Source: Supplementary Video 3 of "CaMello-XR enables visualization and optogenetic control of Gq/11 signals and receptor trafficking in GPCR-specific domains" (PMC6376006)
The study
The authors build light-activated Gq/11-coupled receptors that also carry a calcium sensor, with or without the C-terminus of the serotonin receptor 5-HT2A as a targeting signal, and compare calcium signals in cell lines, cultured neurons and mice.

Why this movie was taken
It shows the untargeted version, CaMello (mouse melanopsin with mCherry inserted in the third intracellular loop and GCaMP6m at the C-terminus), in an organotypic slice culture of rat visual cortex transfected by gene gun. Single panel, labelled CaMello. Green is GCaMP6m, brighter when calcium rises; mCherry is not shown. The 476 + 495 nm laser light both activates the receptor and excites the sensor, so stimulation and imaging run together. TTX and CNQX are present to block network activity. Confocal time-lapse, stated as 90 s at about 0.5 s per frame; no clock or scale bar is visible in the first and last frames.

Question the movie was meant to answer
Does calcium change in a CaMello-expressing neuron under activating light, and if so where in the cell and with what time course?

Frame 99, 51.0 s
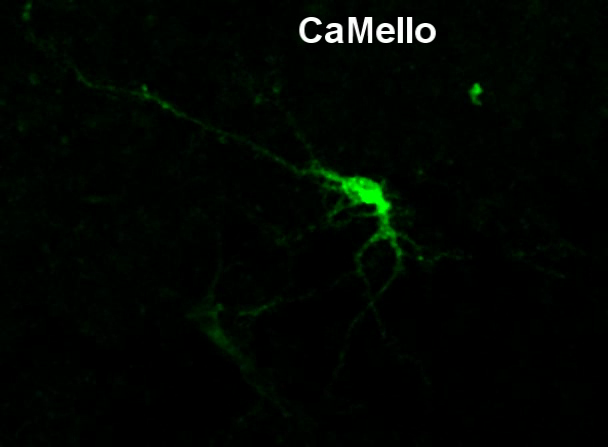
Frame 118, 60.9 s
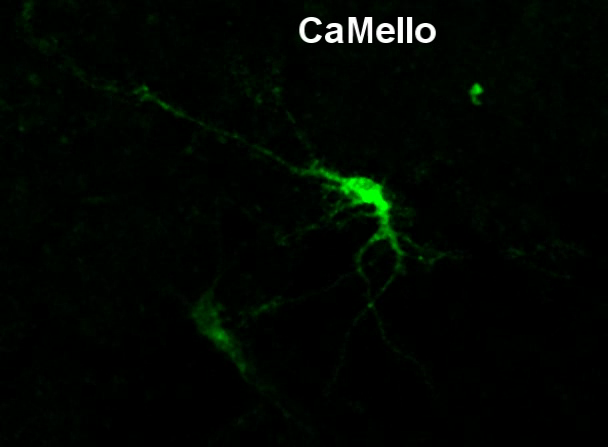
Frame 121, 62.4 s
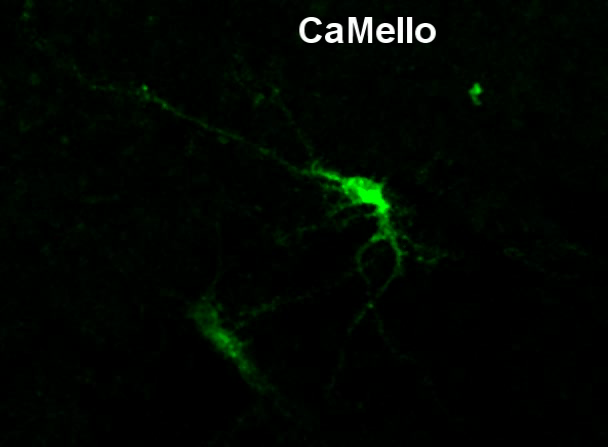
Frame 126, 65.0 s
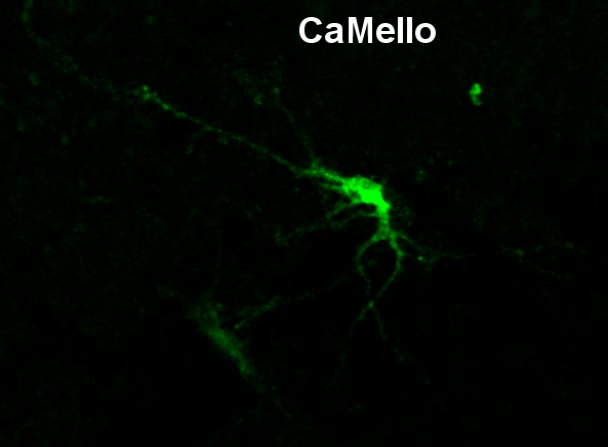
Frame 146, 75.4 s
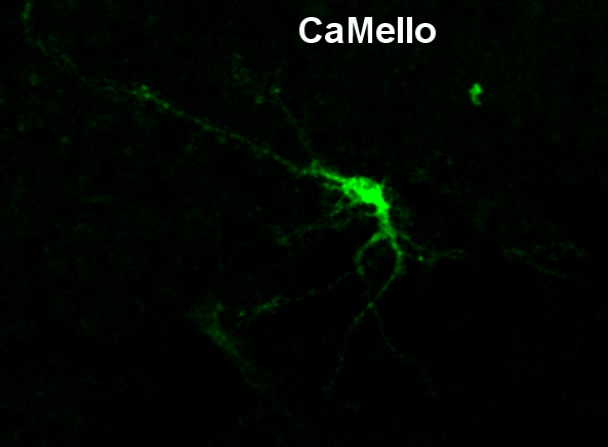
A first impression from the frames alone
One neuron fires a second somatic calcium wave under unchanged light, about 20 s after its soma returned to its starting level. Seen: GCaMP6m creeps up from about 55 s at the rounded end of the soma, steepens along the body by 60.9 s, enters the thick process at 61.4 s, peaks near 61.9 s, and is gone by 70-75 s. The first neuron and the compact spot do not follow. Known: IP3 receptors support regenerative calcium release, and TTX blocks sodium spikes. Inference: refilled stores, or recovered PIP2/IP3, let a receptor that is still lit cross threshold again. The background describes only light-evoked calcium, not re-firing during steady stimulation. The first rise reached both ends of this cell before its middle, whereas the second starts at one end and advances, so the same soma appears to be recruited in two ways. A spontaneous event unrelated to the receptor remains possible.

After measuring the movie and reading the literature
One lit neuron's calcium flares a second time
In the one movie of this kind, one of two neurons under steady activating light let its cell-body calcium fall back to the starting level and about 15 to 20 seconds later produced one more, shorter calcium wave, while its neighbour stayed raised.

What cannot be settled comes first. The imaging light is also the stimulus, and this event has no light-off epoch, drug or receptor-dead control. Its cause is therefore untested. The count is one event, in one of two neurons, in the only CaMello slice movie.

Within that limit the event is real. The dimmer neuron rises at about 4 s, sags from 20 s, and its soma is back at the starting level by about 40 s. It rises again to a peak at 61.9 s, with 73% of the first amplitude and 62 standard deviations above local baseline, and has largely gone by 70 s. The neighbour, the spot and the background do not follow. Shift explains under 1% and defocus 5% of the change; the cell's own first calcium response explains 87%, although plain brightening of the baseline image explains 59%. About a quarter of the neighbour's soma is saturated, so only its dendrites exclude a small event there.

The spread needs a mixed verdict. The rounded end does precede the middle, as reported. But a second focus, where soma meets process, departs at 53.6 s and probably leads (100% of resamplings at 30% rise, 80% at 50%). In the first response the process leads the middle; in the second it comes last. So the order does differ between events, as the first reader suspected, though not as a simple one-ended wave.

The best reading is regenerative release under continued Gq drive, at about 60%. Slow foci, slow spread and little dendritic recruitment favour it. Against it stand the single case, the plateau in the paper's CaMello HEK cells, and a final phase fast enough to include an electrical component. A spontaneous TTX-resistant event is the main rival; such events are known in striatal neurons. Store refilling and PIP2 recovery are conjecture.

The source prints the brightening in Fig. 3a, dim at 30 s and bright at 60 s, without comment in the passages read; it plots only the other cell's neurites. Its text keeps 'sustained' for CaMello and 'transient' for the targeted version. Its own Fig. 4a shows repeated waves under constant ATP in an HEK cell, so repetition under steady Gq drive is ordinary. Neither of the two other slice movies has a late somatic wave, though both have late dendritic ones.

This is a modest lead: a new case of a known kind. Longer recordings of many CaMello neurons with dark or yellow-light epochs and release or channel blockers would decide it.

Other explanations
1. Spontaneous TTX-resistant release not caused by the opsin (about 20%). For: such events are documented in striatal neurons at about 0.008 Hz, median 18 s (PMC3893197). Against: the paper says TTX + CNQX abolish intrinsic oscillation in these cultures, and Fig. 4b shows a quiet trace before agonist, but in one cell with another probe. Not excluded.
2. TTX-insensitive voltage-gated calcium spike or plateau, possibly Gq-triggered (about 14%). For: fast final phase. Against: seconds-long foci first, dendrites +0.8 against soma +16.6. Not excluded without voltage or blockers.
3. Calcium deregulation or phototoxicity (about 5%). Against: recovery to slightly below the starting level by 90 s.
4. Focus, drift, scaling or splice (about 1%). For: plain brightening of the baseline image explains 59%. Against: the first calcium response explains 87%, defocus 5%, shift 0.7%; neighbours and background stay flat.

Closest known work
Nearest opened: PMC3893197. Same: repeated slow somatic calcium transients in putative neurons, persisting in TTX or CNQX/AP5, reduced by store depletion, IP3-receptor block and mGluR5 block. Differs: striatum, endogenous receptor, no imposed constant drive, 2 s sampling, somatic ROI, no map of spread inside the cell.
PMC6376006 (source, opened): prints the second brightening in a still without comment; introduction notes mGluR1 single transient versus mGluR5 oscillation; Fig. 4a oscillation under constant ATP; repeated dendritic transients with targeted constructs.
PMC11962018 (opened, passages): hM3Dq + GCaMP6m in rat visual cortex slice cultures; amplitude up, duration up at DIV 10-11, frequency unchanged; spontaneously active cultures.
PMC6927941, PMC9701604, PMC6396282: listings only.
Left as new: one within-cell map of one repeat event under constant light in an untargeted-melanopsin neuron.

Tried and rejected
Shift, defocus, duplicates as cause (rejected); display rescaling (rejected by flat neighbours and background). A wave from one end only (incomplete: second focus). My own first statement that both events share one spatial order (withdrawn: process leads first, trails second). Synchrony with cell 1 (not seen; its soma is partly saturated). A repeat in HEK movies 1 and 2 (none visible; 35 frames each). A late somatic wave in movies 4 and 5 (none), although the block search did recover their visible dendritic transients. Intermediate bumps in cell 2 from 32-53 s: in the sampled positions the maxima sit at the window start, the tail of the first response.

